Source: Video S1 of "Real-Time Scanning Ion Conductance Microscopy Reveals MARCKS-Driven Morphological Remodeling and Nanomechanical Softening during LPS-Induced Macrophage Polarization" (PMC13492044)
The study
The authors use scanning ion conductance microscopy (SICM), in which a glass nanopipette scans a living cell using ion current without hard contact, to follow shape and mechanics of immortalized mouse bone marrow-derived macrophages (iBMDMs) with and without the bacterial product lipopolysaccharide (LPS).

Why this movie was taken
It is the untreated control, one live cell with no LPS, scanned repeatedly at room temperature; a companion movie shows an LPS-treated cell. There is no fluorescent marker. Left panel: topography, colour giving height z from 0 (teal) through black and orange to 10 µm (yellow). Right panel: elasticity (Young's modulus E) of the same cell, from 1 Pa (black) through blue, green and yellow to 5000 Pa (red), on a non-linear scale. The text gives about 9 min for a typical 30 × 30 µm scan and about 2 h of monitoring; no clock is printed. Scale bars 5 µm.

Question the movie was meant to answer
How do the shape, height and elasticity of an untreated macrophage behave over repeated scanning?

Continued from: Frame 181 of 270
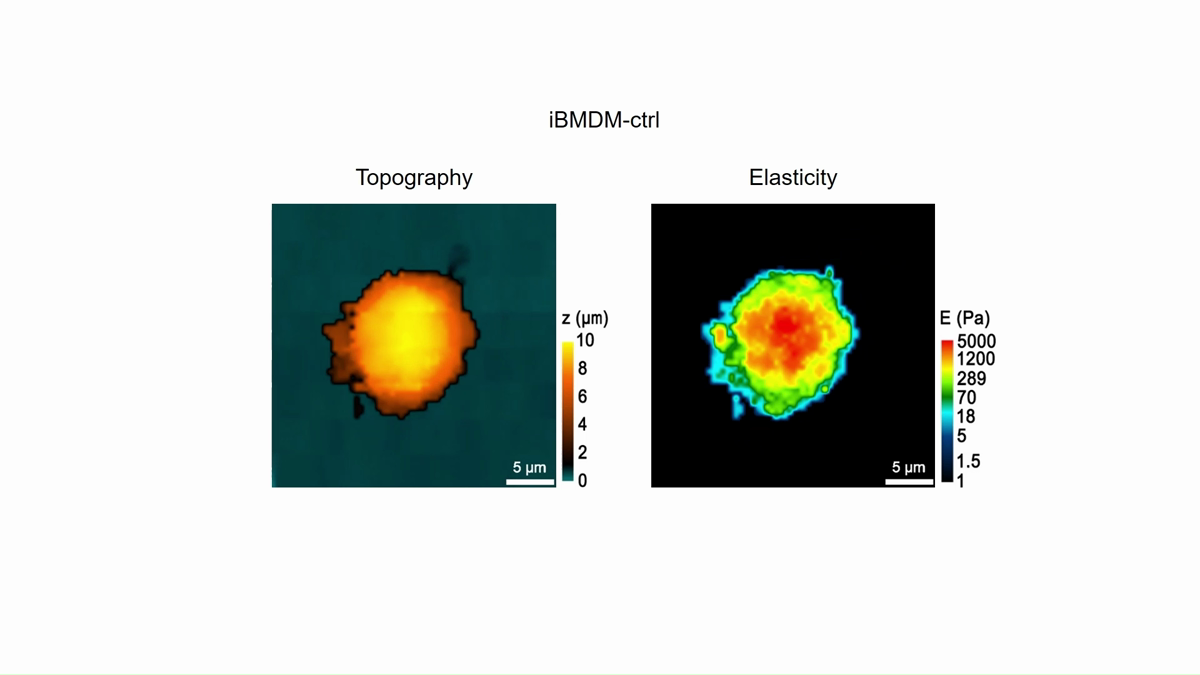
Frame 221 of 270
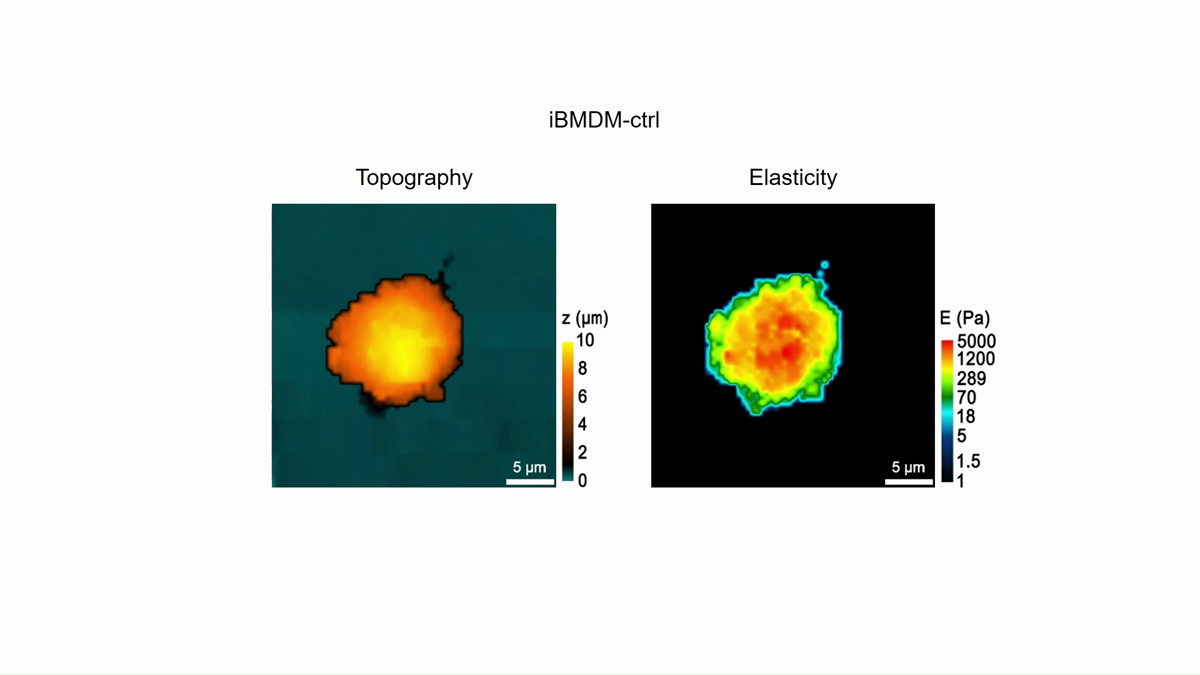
The macrophage has withdrawn its thin fringe and then pushed the same flank out again as a much thicker bulge. The cell first narrowed to about 12 µm and spread a low, soft foot from its lower end, 2–5 µm high and mostly tens to 200 Pa; that foot then largely withdrew as the flank advanced and the body returned to about 14 µm. Because the fringe disappeared before the flank advanced, it was probably a transient ruffle that did not simply fill with cytoplasm. The new bulge stands about 6–7 µm high and mostly reads from 100 Pa to about 1 kPa, so it probably contains cell body and cortex.

The opposite margin has drawn in by about 2 µm, while a low, soft spike at the old arm site first thickened and then thinned into separate specks, probably a retraction fibre still attached to the dish. This suggests another small body shift, about 1 µm, though it is not yet sustained migration.

The dome still reaches 9–10 µm, but its tallest area is smaller and off-centre. The kilopascal core has spread toward the bulge and become patchier, with less of it above about 2.5 kPa, while the cell's overall median stiffness has not fallen, so the cortex and cytoplasm were probably redistributed without any general softening.

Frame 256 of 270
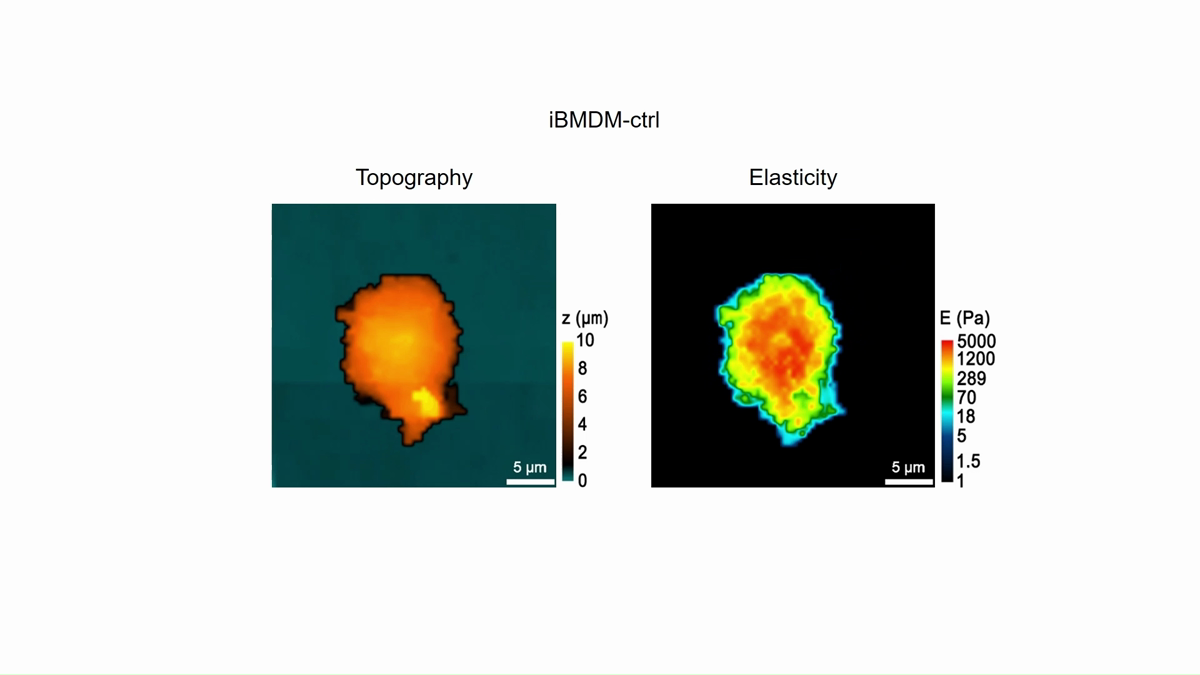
The macrophage pulled in its thick bulge and rounded up, then flattened and stretched out in a new direction, so the body shift I noted last time was not sustained. It first became a broad dome near 10 µm. The body then fell to about 7–8.5 µm and narrowed to about 12 µm, while its lower end tapered out, making the cell about 18 µm long. Cytoplasm probably moved into this actin-driven protrusion, whose tip and side spike read only tens of pascals. The retraction-fibre specks near the opposite end are gone, so they probably detached or were reabsorbed.

At the protrusion's base, a knob about 2–3 µm wide rises to 9–10 µm yet mostly reads around 100–500 Pa. As in the first scan and the later flattened one, a tall soft knob accompanies a lower body. Pressure may be pushing out a bleb there, though a ruffle or tracking error remains possible.

The several-kilopascal core persists, stretched toward the protrusion. Because height fell without clear softening, height alone does not set its stiffness.

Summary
A macrophage's shape reflects a balance between actin pushing the membrane out, myosin-driven tension pulling it back, and adhesions holding some sites to the dish. None of these was labelled here, so their roles are inferred. The movie holds fourteen separate scans as still images; at about 9 min each they span about 2 h, and times below are rough starting times on that basis.

The untreated cell began compact, about 14 µm across with a centre near 8 µm, then heaped up to about 9.5 µm by about 9 min (frame 21). It extended a soft, branched arm at about 27 min (frame 61), had withdrawn it by about 45 min (frame 101), and sent out another lobe from the same site at about 54 min (frame 121). The body moved about 2 µm that way at about 63 min (frame 141), but at about 72 min (frame 161) it moved back and the opposite side protruded. That lobe was withdrawn by about 81 min (frame 181). Near 117 min (frame 256) the cell was lower and elongated. A kilopascal core was present in every scan.

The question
The movie answers this clearly for one cell, but only partly for untreated macrophages in general. The shape changed repeatedly and mostly reversibly, without lasting spreading or a stable front (frames 61, 101, 121, 161, 181, 256). The projected area stayed between about 155 and 210 µm² and the central height between about 8 and 9.6 µm, neither with a trend. Elasticity kept one pattern, a centre of roughly 1.4–2.6 kPa inside a softer margin, while the core's size and patchiness varied; there was no sustained stiffening or softening. Straight edges and blocky steps on borders between scan bands, and motion during each scan of about 9 min, limit fine detail. In the companion LPS movie, measured the same way, the centre falls from about 8.6 to 4 µm and from about 1.4 to 0.4 kPa, while the area grows from about 170 to 220 µm² or more. Scanning alone therefore did not flatten or soften this control, but with one cell each the comparison cannot show how large the LPS effect usually is.

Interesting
First, tall knobs softer than the core appear in frames 1, 101 and 256, which are exactly the three scans with the lowest body. They could be pressure-driven blebs or ruffles; confidence is low to moderate, because tracking errors could mimic them and a knob stands out less on a body already near the top of the height scale. Faster local scans with membrane and F-actin markers, with and without blebbistatin, would test this.

Second, the cell protruded again where it had withdrawn (frames 61, 101, 121), and its apparent tail site later extended (frames 141, 161). Low, soft remnants were seen again at the first site from frame 161 to frame 241, within about 1 µm of those in frame 101, which fits residual adhesion; actin regulators left at the site are another possibility. I am confident of the recurrence, but not of the cause. Paxillin and Rac-activity imaging across many cells could test whether reuse exceeds chance.

Third, stiffness did not follow height. The stiff core shrank as the cell rose (frame 21), doubled in area as it settled slightly (frame 41), persisted when the body became lower (frames 101, 256), and moved with the body (frames 141, 161). It may reflect the nucleus or dense overlying cortex; confidence is moderate, because SICM geometry affects stiffness. Nuclear and F-actin imaging during SICM, plus latrunculin, could separate these.

